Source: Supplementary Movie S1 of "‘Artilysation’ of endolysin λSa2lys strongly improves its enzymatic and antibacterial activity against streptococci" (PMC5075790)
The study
Endolysins are phage enzymes that digest bacterial peptidoglycan. The authors fused a polycationic nonapeptide (PCNP) to the C-terminus of the streptococcal endolysin λSa2lys, giving Art-240, and compare the fusion with its parent on streptococci.

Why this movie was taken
To follow cells under the microscope alongside time-kill counts. Exponentially growing Streptococcus uberis LiCC S648 were washed, mixed 1:1 with Art-240, λSa2lys, PCNP alone (each 0.1 µM final) or buffer alone, and put at once on agarose pads made with the same buffer (20 mM HEPES, 500 mM NaCl, pH 7.4). No fluorescent marker is described; the greyscale images look like phase contrast (dark cells, bright halos). Four fields in a 2 × 2 layout, unlabelled; the caption lists Art-240, λSa2lys, PCNP, buffer, perhaps in reading order, but this is not confirmed. Printed clock 00:00:00 to 01:00:00 (1 h), 61 frames, so about 1 min apart. The matching figure gives a 2 µm scale bar.

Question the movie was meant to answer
Does the appearance of the cells change in each condition, and if so when and in how many cells?

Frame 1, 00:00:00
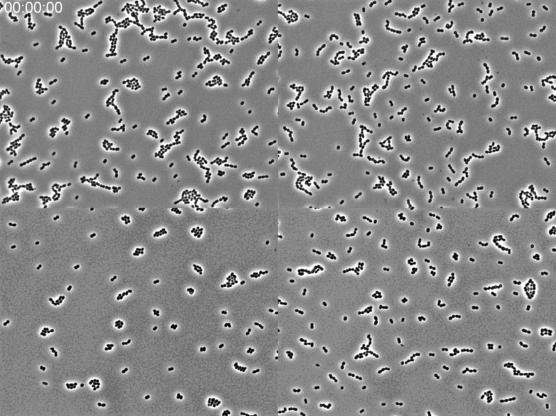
Streptococcus uberis is a Gram-positive coccus that tends to divide in parallel planes, so daughters that do not separate remain as pairs and chains. Its thick, cross-linked peptidoglycan holds the membrane against turgor. From other work, λSa2lys carries an endopeptidase and a glycosidase, which cut the peptide and sugar parts of this mesh, plus wall-binding domains. When enough bonds are cut, the membrane bulges and bursts. The added nonapeptide in Art-240 is positively charged and presumably helps the enzyme reach the anionic, teichoic acid-bearing surface, although 500 mM NaCl should weaken that attraction. The salt also lowers the osmotic drive for bursting, so wall damage and lysis may be separated in time. PCNP alone tests whether charge by itself harms cells; buffer tests starvation and the pad.

At clock zero nearly all cells in all four fields still hold their dense cytoplasm: they are phase-dark, sharply outlined, and joined as pairs, chains or clumps. I see no clear lysis, though the clock need not start at the moment of mixing. The upper fields hold more cells and longer chains, while the lower-left population is sparse; this probably reflects sampling, so the fraction of cells that turn pale will matter more than counts.

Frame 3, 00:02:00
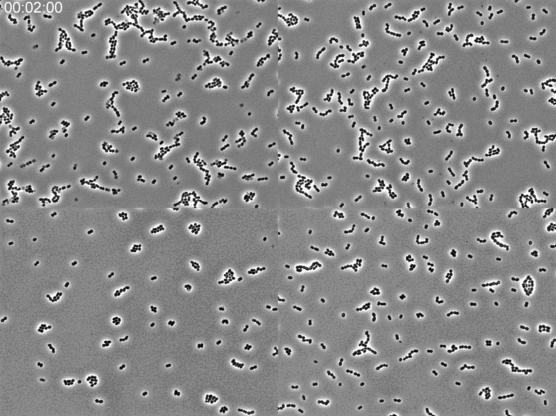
Cells in the upper-left field are starting to lose their cytoplasm. The first losses are already visible at one minute: a short group right of centre and a few cocci in a chain and a clump begin to grey while almost everything else stays dark. By two minutes roughly one traced cell in eight has lost most of its density and halo, including all of that small group and single cells within several chains and clumps. A phase-dark coccus is dense with protein and ribosomes, so a fall to about half its contrast within a few minutes suggests that the membrane gave way and the contents escaped, leaving a faint remnant in place. A slow decline from starvation would be unlikely to act so abruptly.

Pale cells sit beside dark ones in the same chain, so each coccus can fail on its own. Neighbours probably differ in how many wall bonds have been cut, perhaps with enzyme access or growth stage.

The other three fields show no clear lysis, which argues against salt or the pad as the cause. Early lysis fits Art-240 in reading order, but does not prove that assignment.

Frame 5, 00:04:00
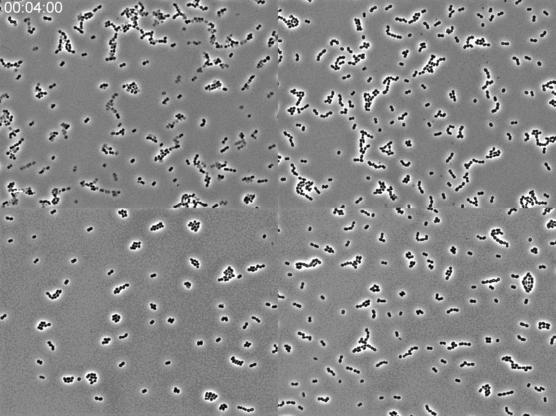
Lysis is now spreading quickly through the upper-left population: about a third of the traced cells are pale by four minutes, up from about one in eight at two. One chain left of centre had only a cell or two fading at two minutes. Its middle cells are pale at three minutes, and most of its length is pale by four. Other chains and clumps also gain grey members, yet most cells in this field are still dark. Faster recruitment fits an enzyme that keeps cutting: bonds are lost in every wall, and more cocci cross the failure threshold each minute. Chain-mates failing close together may share a local enzyme dose or wall age; this does not show that one lysis triggers the next.

The ghosts stay in line at about their original size, so the wall has probably been breached rather than dissolved, letting cytoplasm out while a remnant still links the cells.

In the upper-right field one coccus, at the end of a small clump near the lower edge, begins to grey at about three to four minutes, probably the first failure there. All its other cells look intact. If these cells are receiving λSa2lys, the parent has barely begun to bring them to lysis. Both lower populations remain dark.

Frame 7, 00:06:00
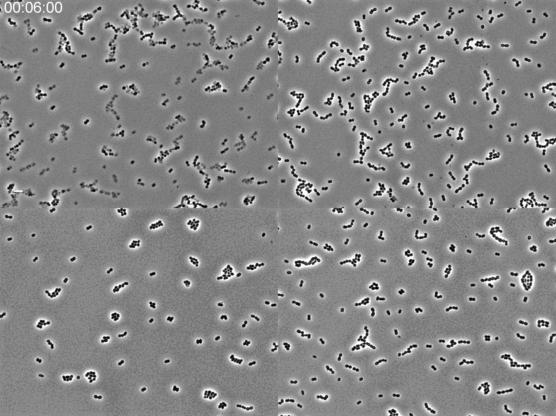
Lysis keeps advancing through the upper-left population, now reaching clumps as well as chains. The compact clump above the centre of that field is mostly dark at four minutes but has several grey members by six, and the branched clump to its right and the large tangle at the top also lose dark cells. About half the traced cells in this field are now pale. Clump members may have been partly shielded or simply needed more cuts; lone dark cells also persist, so shielding cannot be the whole explanation.

In the upper-right field, lysis moves beyond its first cell. The end of the small clump near the lower edge is now a clear grey patch, and scattered cocci in other groups fade too, about one traced cell in twenty by six minutes. If these cells are receiving λSa2lys, the parent causes the same kind of failure, but later and in far fewer cells so far. Both lower populations keep their dense cytoplasm, which fits treatments without a wall-cutting enzyme.

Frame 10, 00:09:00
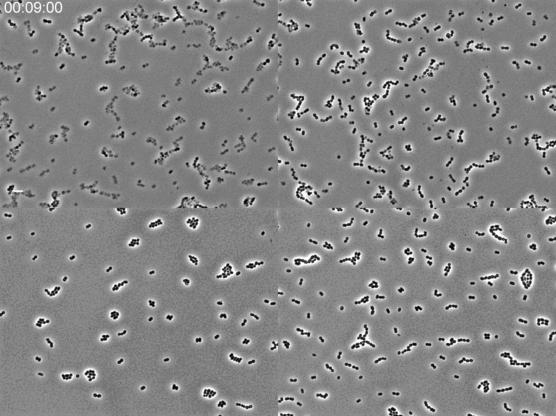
Lysis is now clearly established in the upper-right population. The branched clump above the centre of that field begins to lose dark cells at about seven minutes, and much of its lower part is grey by nine. Single cocci also fade in the tall vertical chain to its right, in the long chain left of centre and in small groups, so about one traced cell in six is now pale. Most cells there still hold their cytoplasm. The pattern repeats the upper-left one: scattered failures within chains, with ghosts left in place, but several minutes behind. If these cells received λSa2lys, both enzymes probably breach the wall the same way, and the nonapeptide mainly speeds binding or access.

The upper-left population is still lysing too, and at a pace only slightly below that of the previous minutes: its pale share rises from about half to about two thirds. The supply of susceptible walls there is therefore not yet spent.

Both lower populations stay dense, so neither the salt nor the pad explains this loss.

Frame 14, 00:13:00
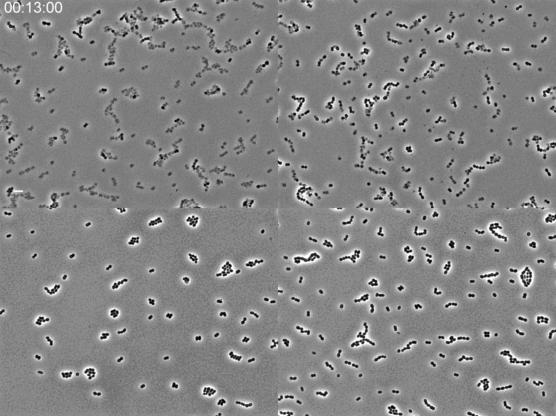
The upper-right population now lyses at its fastest pace so far, and that pace is still moderate. In the long chain left of centre, several middle cocci pale between about 10 and 13 minutes while those at its ends stay dark. The small triangular clump beside it greys further, and by 13 minutes so do the lower tip of the ring-shaped clump above and a short chain near the long curved one. The pale share doubles, from about one sixth to about one third, some 4% of the cells per minute; the upper-left population reached about 10% per minute near its start. So these cells not only start later but also fail over a longer span. That is what slower bond cutting should produce: each wall takes longer to reach its breaking point, so differences between cells spread out in time. A smaller bound dose could explain it as well as slower catalysis.

The upper-left population slows but is not finished, going from about two thirds to four fifths pale as members of mixed clumps and some small groups grey. Its remaining dark cocci are perhaps less susceptible or less exposed to enzyme. Both lower populations remain intact.

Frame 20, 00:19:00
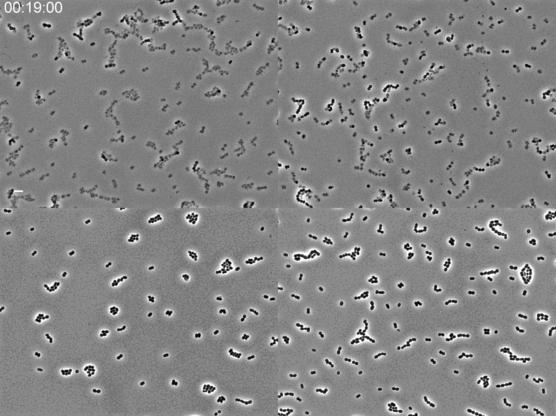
Wall failure continues to spread through the upper-right population, reaching cells that had resisted so far. Between 13 and 19 minutes, more cocci lose density and halo in the curved clump above the centre of that field, in short chains near its left side and in the chain at its right edge. Ghosts and dark cells still sit side by side, and several chains keep many intact members. With no sudden wave, this fits continued bond cutting that brings walls to breaking point one by one.

The upper-left population is not finished either: a few holdouts, including cells in the compact clump right of centre and a small group above it, turn paler. So at least some survivors were slow to lyse rather than fully resistant, though a small dark remainder persists.

Both lower populations keep their dense cytoplasm and chain arrangement. If these are PCNP and buffer, charge alone at this dose causes no visible lysis by 19 minutes, although this contrast cannot show whether the cells are viable.

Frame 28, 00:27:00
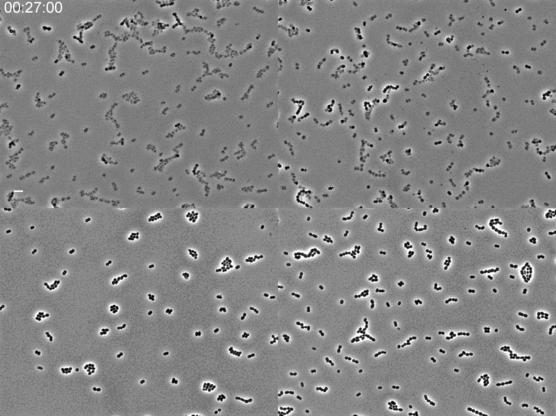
Lysis has slowed in both upper populations, but the upper-right one is now the more active. There the pale share climbs from about one half to nearly three fifths, as single cocci give way in the branched clump at the end of the long curved chain, in the chain at the right edge and in scattered small groups. The brightly haloed cells in the angular chain, curved lower clump and central clumps mostly keep their cytoplasm beside older ghosts. In the upper-left field, where about nine cells in ten are already ghosts, only a few isolated holdouts still lose density. The pace has probably fallen because the cells closest to failure have lysed, leaving those with sturdier walls or less bound enzyme; loss of enzyme activity on the pad could also contribute.

The ghosts stay in place without dissolving, so enough wall or other residue survives to keep their outlines and links.

Both lower populations remain dense. Their chains neither lengthen nor visibly gain cells, as expected in buffer without nutrients, so these cocci are holding their contents rather than growing.

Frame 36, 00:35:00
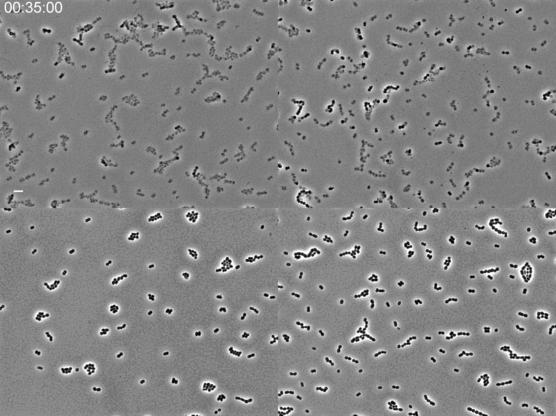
The upper-left population has reached the end of its visible lysis, while the upper-right one keeps losing a few cells. At upper left, about nine traced cells in ten are ghosts and almost none is added now; a rare holdout in a small clump near the left side only fades gradually. At upper right, cocci in the side arm of the long chain left of centre lose their density between about 28 and 30 minutes, and two or three in the middle of the long curved chain follow at about 33. Each goes from dark to grey within a minute or two, as the early ones did, so these are still membrane failures. Either some bound enzyme is still cutting, or walls weakened earlier are only now giving way; the movie cannot separate the two.

The angular chain, curved lower clump and central clumps at upper right keep many dense, haloed cocci next to old ghosts. If this is λSa2lys, the parent has so far left a larger intact fraction than the fusion, more than a third against about a tenth. Dense cytoplasm does not prove that these survivors have undamaged walls, because 500 mM NaCl may be keeping weakened cells from bursting.

Both lower populations remain intact, without visible growth or lysis.

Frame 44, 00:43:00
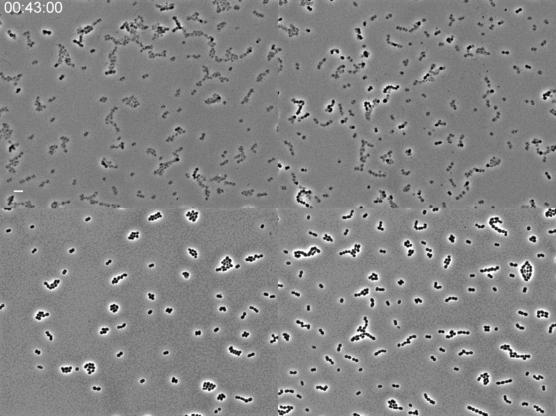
Visible lysis is now rare but has not stopped. In the upper-right field a pair of cocci beside the curved lower clump drops from dark and haloed to grey at 36 minutes, within a single minute, and a coccus in the tall vertical chain fades at about 39. The pale share there rises by a few percent to about two thirds. I can find no such abrupt loss in the upper-left population, where about a tenth of the cells stay dark. If the upper fields are Art-240 and λSa2lys, the gap between them therefore persists, and the parent is closing it only very slowly.

One possible reason for the slowdown is that enzyme stays trapped on ghosts. In *Clostridioides difficile*, an endolysin's binding domain anchors the enzyme to cell remnants after lysis and limits further killing [PMC9045149], and on a pad little may be free to reach survivors. Sturdier walls or lost activity would look the same.

The ghosts still hold their outlines and links, and both lower populations stay dense without growing.

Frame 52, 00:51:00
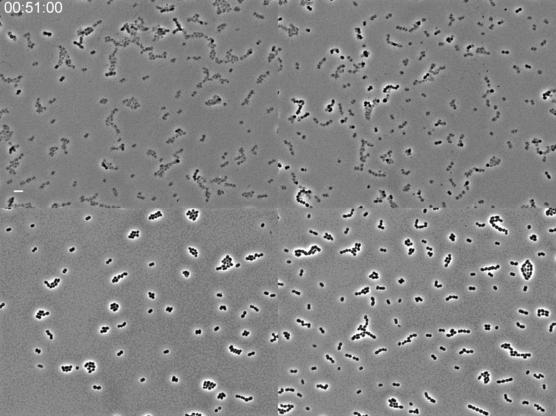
The upper-right population still loses a cell now and then, while the other three hold steady. At about 49 minutes cocci at the tip of the branched clump above the centre turn grey, and so do cells in the dark loop of the central clump left of centre; by 50 to 51 minutes a short chain to the right of that clump has lost its last dark cells. These are cells that kept full density for most of the hour, so at least some long-term survivors were weakened or still under attack. The angular chain and curved lower clump keep their main dark stretches. The upper-left population shows no new failure.

The lower populations keep the same chains and cell outlines, with no lysis or added cells. In rich medium, exponentially growing streptococci often divide within about this time, so these cocci have probably stopped growing for lack of nutrients. Arrest may also matter in the upper fields: without growth, survivors place little new stress on their walls, and any cuts could remain hidden while salt limits turgor. Intact density therefore marks cells that have not burst, not necessarily cells that could still form colonies in the time-kill counts.

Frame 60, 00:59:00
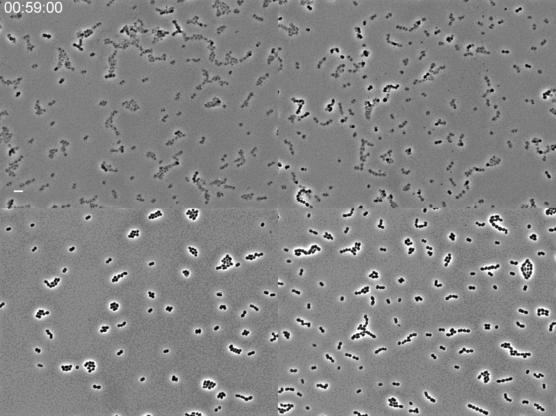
A last few failures occur in the upper-right population. At about 52 minutes the central clump left of centre loses more of its dark loop, and the coccus at the foot of the angular chain, dark until then, turns grey beside its older ghosts. The main stretch of that chain still holds its cytoplasm. The other three populations do not visibly change, and no cell anywhere divides.

Near the hour, the upper-left outcome was set early: greying began by one minute, half the traced cells were pale by six and nearly nine in ten by 19. Upper-right cells began with a single coccus at three to four minutes, were about half pale by 19 and about 70% by now, through a slow tail of late failures. Neither lower population visibly lysed. If the fields follow the caption order, the nonapeptide makes the enzyme act sooner and on more cells within the hour, while the peptide alone does not breach the wall. Better surface binding is a likely reason, since positive charge strengthens both binding and lysis in another wall-cutting enzyme [PMC9241647], though charge did not help the catalytic domain of the streptococcal endolysin PlyC [PMC6628322]. The movie does not show binding, and one field per treatment cannot exclude differences in local dose.

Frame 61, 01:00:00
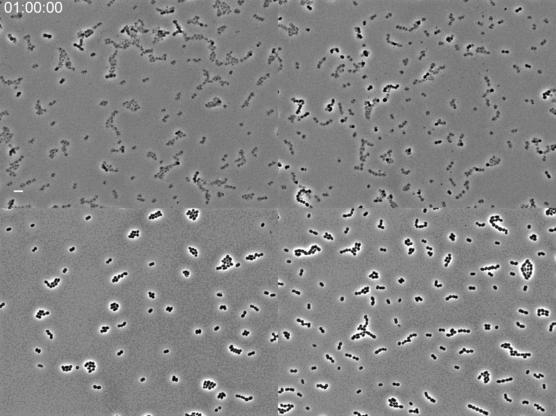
The cells do not visibly change in this last minute. Ghosts stay linked in the upper fields, the dark holdouts keep their cytoplasm, and both lower populations remain dense and undivided.

Most upper-right cocci are now ghosts as well, roughly 70% of those traced against more than 90% at upper left. They form a group well separated from the fully dense survivors in the angular, curved and central groups, rather than a spread between ghost and intact. They do keep somewhat more contrast than the upper-left ghosts, about half that of intact cells against about two fifths. They may have retained a little more of their contents or wall, though small differences in focus between fields could contribute. Ghosts in both fields levelled off within about ten minutes of lysing, so this gap is not simply because the upper-right ones are younger.

If the assignment holds, the fusion and its parent both breach walls, the fusion faster and more completely within the hour, while the peptide alone does not. Whether the dense survivors can still grow is a question for the time-kill counts.

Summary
*Streptococcus uberis* cocci hold their membranes against turgor with a peptidoglycan wall. An endolysin cuts that wall until the membrane fails and the dense cytoplasm escapes, so a phase-dark, haloed coccus becomes a grey ghost, usually within a few minutes. At clock zero nearly all cells in the four fields are dense. Upper-left cells begin to fade by one minute; about half of the traced cells are pale by six minutes and nearly nine in ten by 19, after which almost none is added. In the upper-right field one coccus greys at three to four minutes, about one in twenty is pale by six, about half by 19 and roughly 70% by the hour. Its lysis peaks near 9 to 13 minutes at well under half the upper-left pace, then trails off without quite stopping: single cells still fail at about 36, 49 and 52 minutes. Ghosts keep their outlines and links, so the walls are probably breached rather than dissolved. Both lower populations stay dense and undivided for the hour, presumably because the buffer lacks nutrients. The salt and pad alone therefore do not explain the lysis.

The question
Yes, appearance changes, but only in the two upper fields. Upper-left cells pale from one minute, and more than 90% of about 350 traced cells are ghosts by the end. Upper-right cells follow, a few from three to six minutes and many from seven; about 70% of some 375 are ghosts by the end. So they differ in speed and in the fraction left dense, and the second gap was still closing slowly. None of about 360 traced lower cells clearly lyses. The frames at 0, 6, 19 and 60 minutes show this best. The movie answers clearly for each field, but only partly for each treatment: the field order is unconfirmed and there is one field per condition. Reading order would make Art-240 faster than λSa2lys, with PCNP and buffer inactive. Density does not measure viability.

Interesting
Fully dense survivors touch one another about twice as often as chance placement predicts in the upper-right field, as in the angular chain, and more often than chance at upper left too. The excess is confined to touching cells and, at upper right, disappears if paler cells are counted as survivors, so it is tentative. Sister cocci may share wall state; a regional shortage of enzyme should have protected wider patches. Labelled enzyme and lineage tracking would test this.

Ghosts stay linked and about their original size for most of the hour. Residual peptidoglycan or septal material may hold them, or the pad may simply pin them. I am confident of the persistence, not the cause. Wall dyes, electron microscopy and flow in a microfluidic chamber would separate these.

Lysis has a long tail at upper right: cells that kept full density for 50 minutes can still fail within a minute or two. Enzyme may be mostly trapped on ghosts, as an endolysin's binding domain does in *C. difficile* [PMC9045149], or lose activity, walls may differ, or salt may hide damage. The late failures are clear; the cause is a guess. Adding fresh enzyme would test depletion, and lowering salt while imaging a membrane-integrity dye would reveal hidden damage.

